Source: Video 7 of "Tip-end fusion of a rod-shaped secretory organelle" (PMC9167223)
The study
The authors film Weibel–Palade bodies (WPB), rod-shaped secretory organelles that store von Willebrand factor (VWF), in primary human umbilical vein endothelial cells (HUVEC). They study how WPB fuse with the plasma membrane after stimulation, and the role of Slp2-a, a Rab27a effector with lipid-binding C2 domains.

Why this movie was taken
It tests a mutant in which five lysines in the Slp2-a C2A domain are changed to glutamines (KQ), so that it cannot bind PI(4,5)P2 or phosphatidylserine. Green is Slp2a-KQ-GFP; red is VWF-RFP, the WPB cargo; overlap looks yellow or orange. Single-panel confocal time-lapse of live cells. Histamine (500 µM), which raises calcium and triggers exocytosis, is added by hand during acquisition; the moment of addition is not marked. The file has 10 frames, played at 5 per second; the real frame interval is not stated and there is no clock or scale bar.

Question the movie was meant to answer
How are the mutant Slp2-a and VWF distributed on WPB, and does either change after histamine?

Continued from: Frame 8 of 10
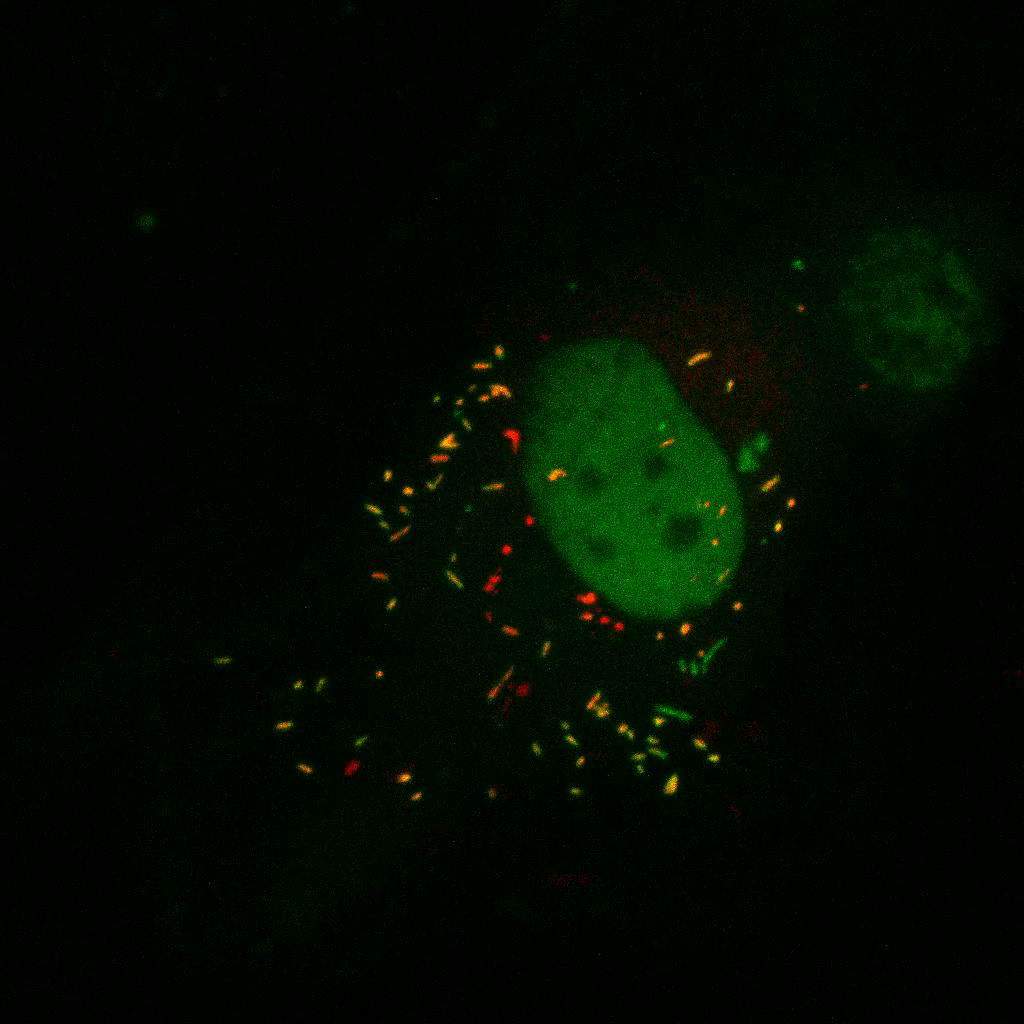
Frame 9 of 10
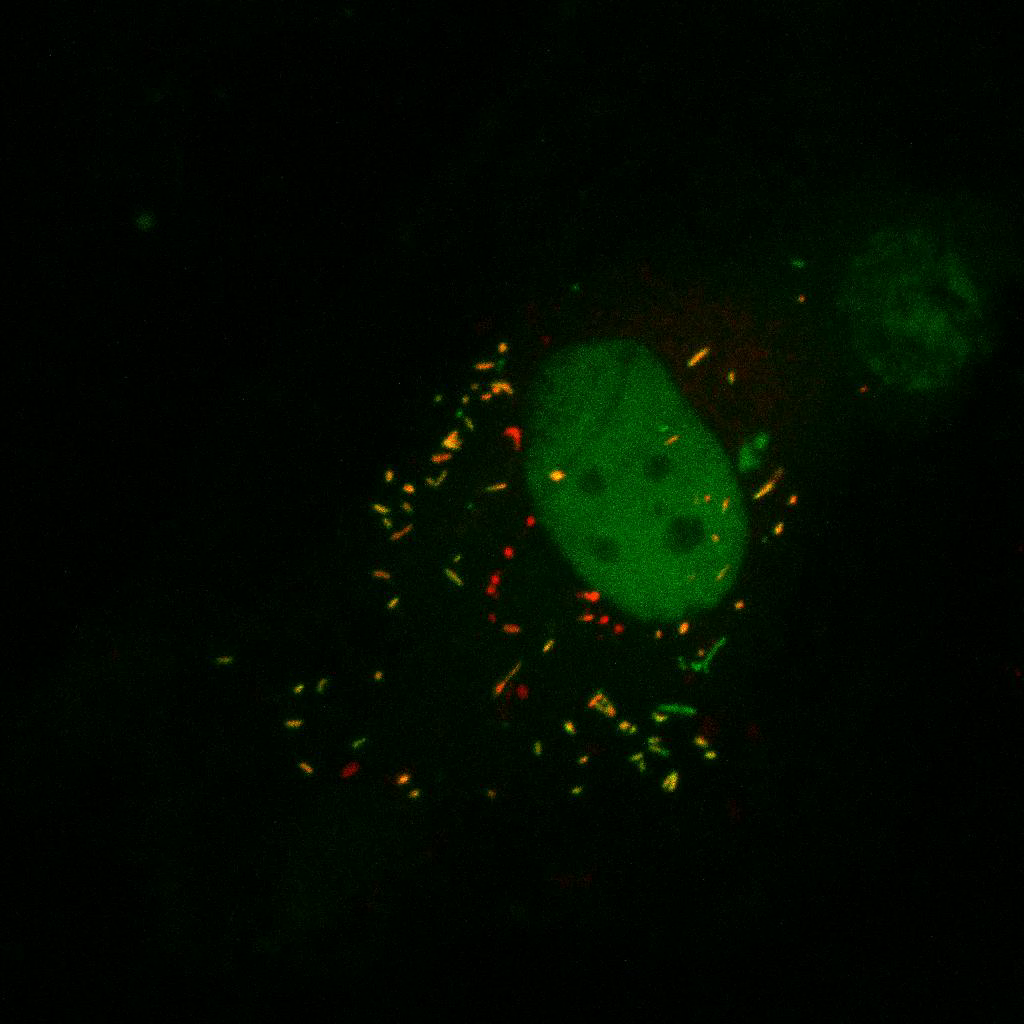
Exocytosis remains paused, with no dual-labelled Weibel–Palade body clearly becoming a VWF-only spot. Over the left side of the nucleus, a bent dual-labelled body has become compact and bright but keeps both VWF and Slp2a-KQ. It has probably turned toward end-on, showing that rounding alone does not indicate fusion; loss of the mutant and fading VWF are also needed.

The rod at the nucleus's right edge now looks longer and thinner, probably because it has tilted into the optical section or lies end to end with another. Tilt could therefore also explain part of its earlier apparent movement. Below the nucleus, the touching rods have rearranged into an angular cluster without losing either label.

The VWF patch beside the long rod keeps its brightness. The lower-left body dims by roughly a tenth, about as much as VWF in unfused rods, so bleaching explains it as well as slow dispersal would. An elongated VWF-rich perinuclear body now resolves into two rounded ones, still with little mutant.

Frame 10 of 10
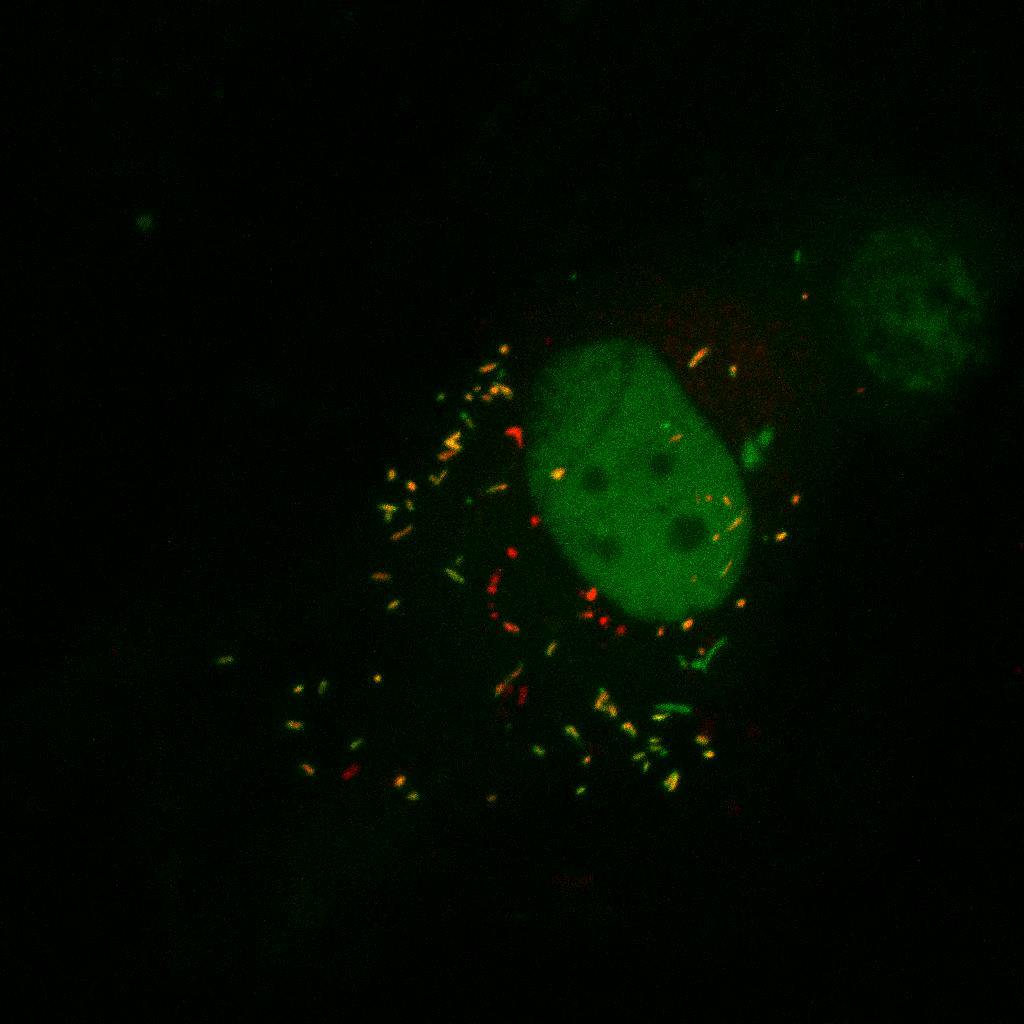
The cell ends the movie with exocytosis still largely paused and a reserve of unfused Weibel–Palade bodies. The rod at the nucleus's right edge has gone from its place, and a similar dual-labelled rod now lies over the nucleus nearby while its two former neighbours barely shift. It was probably carried inward, perhaps on microtubules, so its disappearance should not be counted as fusion.

The VWF spot beside the long rod is oblong again and dimmer, while the lower-left body hardly changes. Neither regains Slp2a-KQ, as expected if VWF is retained at fusion sites and still changing shape. The long rod has lost about a quarter of its VWF signal and a fifth of its mutant, so focus or tilt is likelier than a new fusion; a diffuse VWF patch now touching its lower end may be older released VWF or a first leak.

Across the movie, Slp2a-KQ stays on unfused WPB and is lost where VWF appears to be released, lingering at some sites only briefly as a haze. Some fusion can therefore probably occur in a cell expressing the mutant. With endogenous Slp2-a possibly present, C2A lipid binding cannot be called dispensable.

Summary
Endothelial cells store VWF in Weibel–Palade bodies. In other work, Rab27a on these organelles recruits Slp2-a, whose C2A domain can bind plasma-membrane lipids, and histamine-evoked calcium triggers fusion. Real times are unknown, so I use frames. In frame 1, Slp2a-KQ sits on most VWF rods and fills the nucleus, while rounder perinuclear VWF bodies carry little. By frame 2, probably after histamine, about a fifth of the dual-labelled bodies are gone. Some have become round VWF spots; others leave short-lived hazes of mutant beside or without VWF, as expected after membrane merger. About a quarter of the rest are lost by frame 3, and at least one mutant-only rod dissolves too. A dual-labelled rod below the nucleus becomes a VWF-only spot in frame 4. From frame 5 to 10 the count stays near 70 and no new event is clear. A reserve of dual-labelled rods pivots and moves, while some released VWF fades and some stays at its site. The perinuclear VWF bodies persist. Focal shifts probably explain some losses, and rods reappear over the nucleus in frame 6.

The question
The movie answers this partly. Slp2a-KQ is clearly on most VWF-containing rods in frame 1, with some mutant-only structures, and it remains on unfused rods to frame 10. So WPB targeting does not require C2A lipid binding. VWF changes in frames 2–4: many rods vanish and some become rounded or diffuse VWF without mutant. At those sites Slp2a-KQ is lost, sometimes after a brief haze, and it never outlines the cell edge. In the companion wild-type movie, Slp2-a also sits on WPB but marks part of the cell border and is not concentrated in the nucleus, so this cell fits loss of membrane binding. That movie also loses dual-labelled bodies, but at another histamine dose and unknown timing, so rates cannot be compared. Unmarked histamine, no untreated control and focus drift leave the causal link probable. Possible endogenous Slp2-a means the need for lipid binding in fusion remains untested.

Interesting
First, surviving rods shift from VWF-rich toward mutant-rich signal. In rods followed from frame 2 to 10, VWF roughly halves while mutant falls by about a fifth, so further recruitment is unlikely. Bodies with VWF alone also dim, which favours RFP bleaching, though partial cargo loss remains possible. Confidence in the shift is good, in its cause moderate. Unstimulated, identically illuminated cells would test this.

Second, VWF remains at a few apparent fusion sites through frame 10, notably lower left, while other patches disperse. Narrow pores, known from other work to retain VWF in about a tenth of fusions (PMC3843139), or surface anchoring could explain it. Confidence is moderate for persistence, low for mechanism. Antibody against external VWF without permeabilisation, a pH-sensitive cargo and flow would help separate these.

Third, perinuclear VWF bodies with little mutant persist while many mutant-bearing rods disappear. They may be immature and not yet able to fuse, or simply far from the membrane. Confidence is moderate. Rab27a co-imaging, pulse-labelled VWF to date organelles, and three-dimensional imaging of distance to the membrane during histamine would distinguish age from position.

